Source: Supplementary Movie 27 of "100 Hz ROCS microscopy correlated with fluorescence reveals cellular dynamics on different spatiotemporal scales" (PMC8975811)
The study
The authors develop rotating coherent scattering (ROCS) microscopy, a fast label-free laser-scattering method with about 160 nm resolution, combine it with fluorescence, and test it on several kinds of living cells.

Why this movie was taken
It belongs to the part on LecA, a lectin of the bacterium Pseudomonas aeruginosa that binds the glycolipid Gb3 on host cells. Human H1299 lung carcinoma cells were given Cy5-labelled LecA (5 µg/ml); the text puts this imaging about 20 min after addition. One panel shows a cropped region (ROI 2) at the cell periphery. Gray is unlabelled TIR-ROCS scattering from the cell surface and outer cortex (10 ms exposure, acquired at 100 Hz). Orange-red, yellow where brightest, is TIR fluorescence of LecA clusters (50 ms exposure, 2 Hz), so the two channels update at different rates. The printed clock runs from 0.00 to 38.75 s over 156 frames, about 0.25 s per frame; how the 100 Hz data were reduced is not stated. Scale bar 1 µm.

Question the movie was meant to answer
How do LecA clusters behave over time at the cell periphery, and how does this compare with activity of the surrounding cell cortex?

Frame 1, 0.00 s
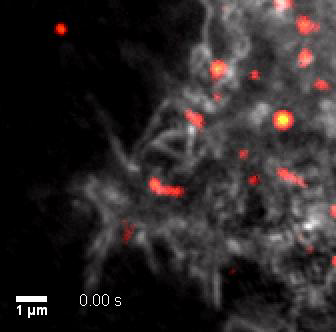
The thin edge of a human lung carcinoma cell presses against the coverslip here, its plasma membrane backed by an actin cortex and extended outward as slender processes, probably filopodia or retraction fibres. Its outer leaflet carries the glycolipid Gb3. LecA is a tetramer with one galactose-binding site per subunit, so one lectin can crosslink several Gb3 molecules. In vesicles containing Gb3, LecA bends the membrane inward, into invaginations that look unlike the narrow tubules made by Shiga toxin B, and in epithelial cells LecA alone is reported to travel to late endosomes and lysosomes (PMC8350385). The experiment asks whether these clusters move, change shape or disappear over tens of seconds, and whether they follow the cortex, whose label-free scattering reports structure rather than any one protein.

About 20 min after addition, LecA is already gathered into discrete clusters of very unequal brightness, suggesting different lectin loads or depths in the evanescent field. Most are compact spots, but two are about 1 µm long, one of them bent near the cell margin. These could be LecA-lined invaginations, lectin along a membrane fold, or adjoining clusters; a single frame cannot decide, nor show whether they are still at the surface. One spot lies beyond the visible cell, probably stuck to the glass. The cortex around the clusters is a mesh of strands, loops and bright patches, whose dynamics later frames must reveal.

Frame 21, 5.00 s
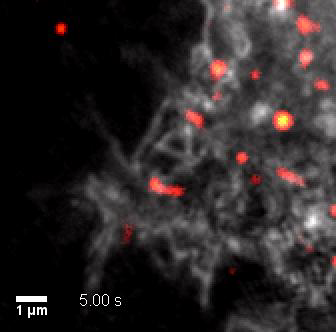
The cortex remodels within seconds while nearly all the LecA clusters hold their positions, so over this interval the two are largely uncoupled. Along the lower margin, one slender process shifts sideways by roughly a third of a micrometre, and another, next to the faint LecA patch, fades along with the bright cortical spot at its base. The strands framing the triangular gap near the edge dim and rearrange, probably through actin turnover and membrane motion, although a small height change would also alter scattering. The bent and straight elongated clusters keep their length and shape, which argues against chance alignment of freely diffusing spots and fits lectin held in a stable structure.

One small interior cluster is the exception: it roughly doubles in brightness by 4.50 s and by then lies about 0.17 µm nearer the lower margin, while its small neighbour stays put and loses about a quarter of its signal. The brightening one may have come closer to the glass, where evanescent excitation is stronger, or gained lectin; the opposite change next door argues for something local. The LecA image is renewed only every 1.5 s of the clock, so this could be a jump or a glide, and brief release from a cortical constraint is only one reading.

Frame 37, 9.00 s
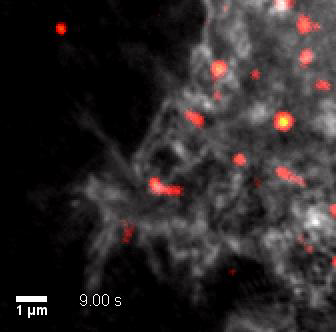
The cortex reorganises in an abrupt step: the strands framing the triangular gap hold their arrangement until about 7.75 s, then the upright strand loses half its signal by 8.25 s while a short, bright oblique patch takes shape over the same half second and is complete by 9.00 s. This speed suggests that a strand under tension detached or was severed, or that membrane folds slipped, more than gradual filament turnover; lifting away from the glass could also contribute. The short LecA cluster at that strand's upper end stays put, as does the bent one below, so neither seems to be carried by this strand.

At the margin, one slender process pivots outward by roughly 0.4 µm, mainly around 7-8 s, while a lower one loses half its signal between one frame and the next at 6.50 s, probably by retracting or leaving the illuminated layer.

Two small interior clusters shift by about 0.1 µm toward the lower margin near the end, and the fainter has now lost about two thirds of its starting signal. The brighter one lies more than 0.2 µm from where it began, so any tether holding it is loose or moving; dimming alone cannot show uptake.

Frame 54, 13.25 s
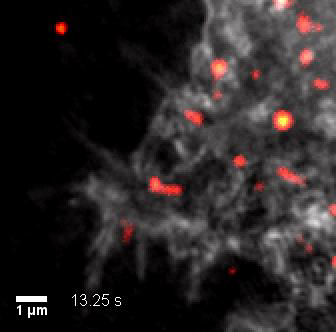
The outer cortex and its processes keep rearranging while most LecA clusters stay within about 0.1 µm, strengthening the case for clusters held locally rather than swept along by the moving margin. The paired strands bordering the triangular gap stay distinct until about 11.75 s, then their upper part blurs into a diffuse patch, perhaps as a membrane fold relaxes or filaments disperse; the oblique patch inside the gap persists, so the earlier rearrangement was a lasting change. The outer process swings further from the cell edge and dims. Below the faint LecA patch, the oblique process swings between about 11.50 and 12.00 s until it stands straight out from the margin. It can be followed frame by frame, so this is one process pivoting near its base.

In the interior, one round cluster makes a back-and-forth excursion of about 0.1 µm near the end. Its faint neighbour brightens again at 13.25 s, about 0.1 µm nearer the lower margin than at 9.00 s, so its earlier dimming was not permanent loss or uptake; height fluctuation is more likely. It did not return to its old place, which hints at slow travel rather than jitter about a fixed point.

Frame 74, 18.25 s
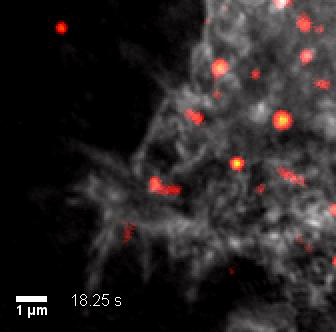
The interior round LecA cluster that stepped back and forth earlier now brightens where it is held. Its signal is steady until about 15.75 s, rises by 16.50 s and stays high, while it shifts only about 0.1 µm toward the lower margin. The other clusters hold steady or dim slightly, so this is a local change rather than stronger illumination. No neighbouring cluster merges with it, which makes fusion unlikely. The simplest reading is that its membrane patch moved closer to the glass, where tens of nanometres can matter in an evanescent field; added lectin or compaction remains possible. The brightening argues against loss into the cell.

The nearby cortex shows no matching abrupt break. Instead, the cell margin outside the triangular gap sharpens into a nearly straight line by 17.50 s, perhaps as membrane and cortex tighten or settle toward the glass. The oblique patch persists, and the process below the faint LecA patch tilts by about 0.2 µm. The bent cluster beside this remodelling stays anchored, although its long arm dims a little.

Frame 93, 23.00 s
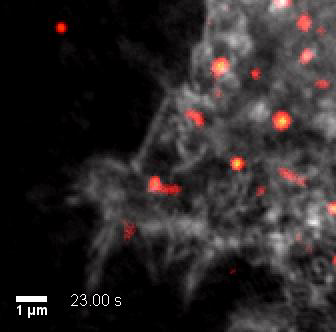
The cortex and slender processes keep reshaping the cell edge while most LecA stays held in place. The outer process draws in toward the cell from about 19 s, and by 21.50 s an arched rim stands where it projected, persisting to 23.00 s. It may have folded back or merged with a small membrane ruffle; scattering alone cannot tell these apart. Along the lower margin, a tapered process thickens from about 20.75 s, while its neighbours tilt and briefly form V shapes, suggesting processes pivoting at their bases. Inside the triangular gap, the oblique patch resolves into a curved strand reaching the lower border, while the outer margin stays straight, as expected for an edge under tension.

The bent cluster keeps its shape, and the round interior cluster that brightened earlier remains bright, so that change was lasting. Deeper in the cell, beyond the large bright cluster, a two-lobed LecA cluster comes apart: its small side lobe, about 0.4 µm from the main body early on, is about 0.6 µm away by 20.50 s with a dark gap between them, and it keeps its brightness. This could be a LecA-coated bud or tubule separating, or one of two neighbouring clusters moving off. No cluster vanishes, so uptake is not shown.

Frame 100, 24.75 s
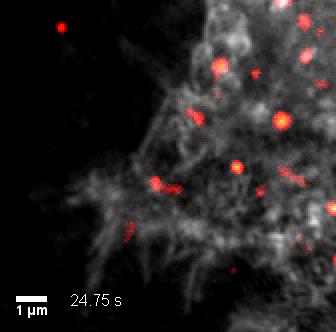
The cortex loses a membrane feature within about a second, while LecA again shows only small motion. The arched rim beyond the bent cluster weakens from about 23.25 s, partly recovers at 24.00 s and is gone at 24.25 s, as the bright corner where it met the straight margin also dims. The record skips about half a second at 24.00 s, so the last part of this loss was less sudden than it looks. The earlier suggestion of a lasting fold now looks less likely. A short-lived ruffle that flattened or lifted from the glass fits better. Along the lower margin, the tapered process resolves into two thin, nearly parallel strands by 24.00 s, probably neighbouring processes separating, though a change in height could reveal two edges of one structure.

Separately, the round interior LecA cluster nearest the bent one lies about 0.1 µm nearer the lower margin in the new LecA image at 24.50 s, well above the apparent shift of the spot on the glass. No nearby cortical break accompanies it, so it may have slipped within a local tether. The faint LecA patch stretches slightly along the margin's processes, while the bent cluster stays anchored.

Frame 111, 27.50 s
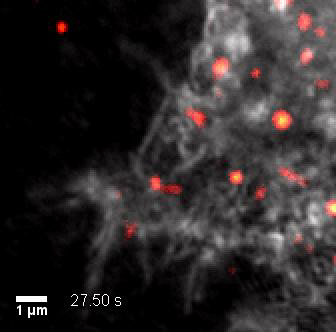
The round interior LecA cluster nearest the bent one is travelling toward the lower margin. Successive LecA images, 1.5 s apart, place it about 0.2 µm further at 26.00 s and another 0.15 µm at 27.50 s. Following the earlier shift in the same direction, this makes slipping within one fixed tether less likely. At roughly 0.1 µm per second on the printed clock, intermittent pulling by a motor or escape through cortical compartments would fit, but the LecA images are too sparse to tell gliding from hopping. Its small neighbour moves less than 0.1 µm, and the scattering texture around them shows no matching shift, which argues against bulk cortical flow. It is dimmer at 26.00 s and partly recovers at 27.50 s, perhaps through a change in height.

A faint LecA spot appears by 26.50 s at the bright cortex near the base of the outer processes and strengthens by 27.50 s, having either gathered there or entered the evanescent field. The faint marginal patch shortens again, so its stretching was reversible. One of the two parallel strands below fades, while the bent cluster remains anchored.

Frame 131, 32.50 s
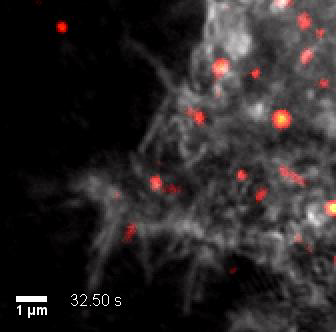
The round interior LecA cluster nearest the bent one first loses more than half its signal, then turns aside. Its brightness drops between the LecA images of 27.50 and 29.00 s with almost no movement; by 30.50 s it has shifted about 0.16 µm, mainly sideways away from the bent cluster and only slightly back from the lower margin, and then it settles. Its travel therefore stops without being undone, which weakens the idea of steady motor pulling in one direction. Hopping between neighbouring confinement sites fits, and so does a cluster that reached the end of a guided run. The large bright cluster nearby stays steady, so bleaching is unlikely to explain so sharp a drop. The membrane patch may have lifted deeper into the evanescent field or shed lectin. Early inward budding is possible, but the cluster remains visible, so uptake is not shown.

The bent cluster's long arm loses about half its signal while its compact end keeps its place and most of its brightness, suggesting that the arm is lifting or losing lectin. The faint marginal patch elongates again beside the processes by 29.25 s. Meanwhile, the outer upper process sharpens and the oblique strand in the triangular gap shortens, without visibly dragging the neighbouring clusters.

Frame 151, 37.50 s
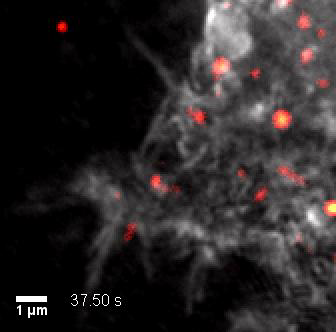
The round interior LecA cluster nearest the bent one fades again, this time without a clear step. It holds its signal until 34.25 s, weakens from about 35.00 s and is only a faint spot by 36.75 s, within 0.1 µm of where it was. Its neighbour toward the lower margin stays bright, so a local cause dominates, although slight dimming of other small clusters suggests some bleaching. Lifting away from the glass would explain this; early inward budding fits too, but nothing here separates the two, so uptake remains unproven. No matching break appears in the cortex beside it.

The bent cluster's arm breaks into a stub and a separate faint spot by 37.50 s, close to the lowest signal displayed, while the compact end stays anchored. A LecA-lined invagination might be pinching, but uneven lifting or a patchy fold would look the same.

Meanwhile, the upper cortical patch is still slowly brightening, a rise of roughly a third that began around 22 s, probably as membrane thickens or settles, and a sideways process grows clearer beyond the outer edge. The anchored clusters follow neither.

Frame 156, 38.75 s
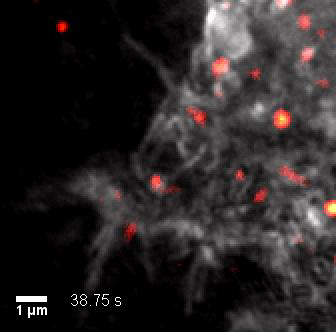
The round interior LecA cluster nearest the bent one regains part of its signal in the last LecA image, taken at 38.00 s, within about 0.1 µm of where it faded. This single recovery argues against completed uptake and fits membrane moving up and down in the evanescent field, though lectin exchange remains possible. The bent cluster's separated spot becomes a faint streak reaching back toward the compact end by 38.00 s, so the pinching suggested earlier now looks less likely than an arm that lifted unevenly, at signal levels close to noise.

The cortex remains active: looped strands in the upper triangular gap and the margin beside it become more distinct, and the outer upper process sharpens with a slight bend, while neighbouring clusters barely move.

Over the whole movie, the cortex and processes rearrange within seconds, whereas most LecA clusters stay within about 0.1 µm, probably tethered to stable membrane or cortical sites. Two small interior clusters are clear exceptions: they end about 0.75 and 0.6 µm from where they began, both nearer the lower margin. Transport of some clusters is therefore visible; fading and separation could reflect uptake, but the images do not prove it.

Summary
LecA can crosslink the glycolipid Gb3 in the outer leaflet. About 20 min after addition, it has already gathered into compact and elongated clusters on a thin cell edge backed by actin cortex. The cortex rearranges within seconds: an upright strand framing a triangular gap gives way between 7.75 and 8.25 s, an arched rim arises by 21.50 s and is gone by 24.25 s, and slender processes pivot, fade and sharpen throughout. Most LecA clusters stay within roughly 0.1 µm, as expected if they are tethered. Two small interior clusters are exceptions, ending about 0.75 and 0.6 µm from their starts, both nearer the lower margin. One of them brightens by 17.50 s, travels fastest between 23.50 and 27.50 s (about 0.1 µm per second), loses more than half its signal by 29.00 s, turns aside by 30.50 s, then fades further and partly recovers at 38.00 s. Deeper in the cell, a two-lobed cluster separates into two spots by 20.50 s. The bent cluster's arm loses about four fifths of its signal while its compact end stays in place and dims by about two fifths.

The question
The movie answers it partly. It shows clearly that most clusters at the periphery persist and hold position while the cortex around them reorganises; the bent cluster's compact end and the large bright cluster at 0.00, 23.00 and 38.75 s show this best. The two small interior clusters (0.00, 13.25, 32.50 s) show that some are transported. LecA follows no visible cortical break, and the scattering texture around the moving clusters shows no shift that matches theirs, so coupling looks weak, although static scattering could hide a faint flow. The LecA image changes only every 1.5 s of the printed clock, so faster coupling, and the difference between gliding and hopping, would be missed. The authors' legend says that the movie shows transport and endocytosis events. Transport is visible; the fading clusters and the separating lobe are candidates for endocytosis, but height changes, lectin exchange and bleaching (about a fifth for the spot on the glass) are not separated here.

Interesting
First, the two small interior clusters share a direction of travel and have each covered about 0.4 µm toward the lower margin by 23.50 s, while the straight elongated cluster nearby barely moves. A local membrane flow could carry both, but the visible cortex does not move with them, and later only one speeds up. I am sure of the displacement, unsure of the cause. Tracking LecA with labelled actin, with and without myosin inhibition, would test it.

Second, the two-lobed cluster's side lobe moves from about 0.4 to 0.6 µm from the main body between 9 and 20.50 s, and the gap clears while the lobe keeps its brightness. Fission of a LecA-coated bud or tubule would look like this, and so would two neighbouring clusters drifting apart. I am fairly sure of the separation, unsure of its meaning. A membrane label with a scission marker would help. The bent cluster's arm, fading faster than bleaching explains, may be a related case; multi-angle TIRF would separate height from lectin loss.

Third, a faint LecA spot appears by 26.50 s at the base of the outer processes and persists to 38.75 s. It could be new clustering or arrival from above. I am sure it appears, not why. Washing out free LecA, with volumetric imaging, would help distinguish these.

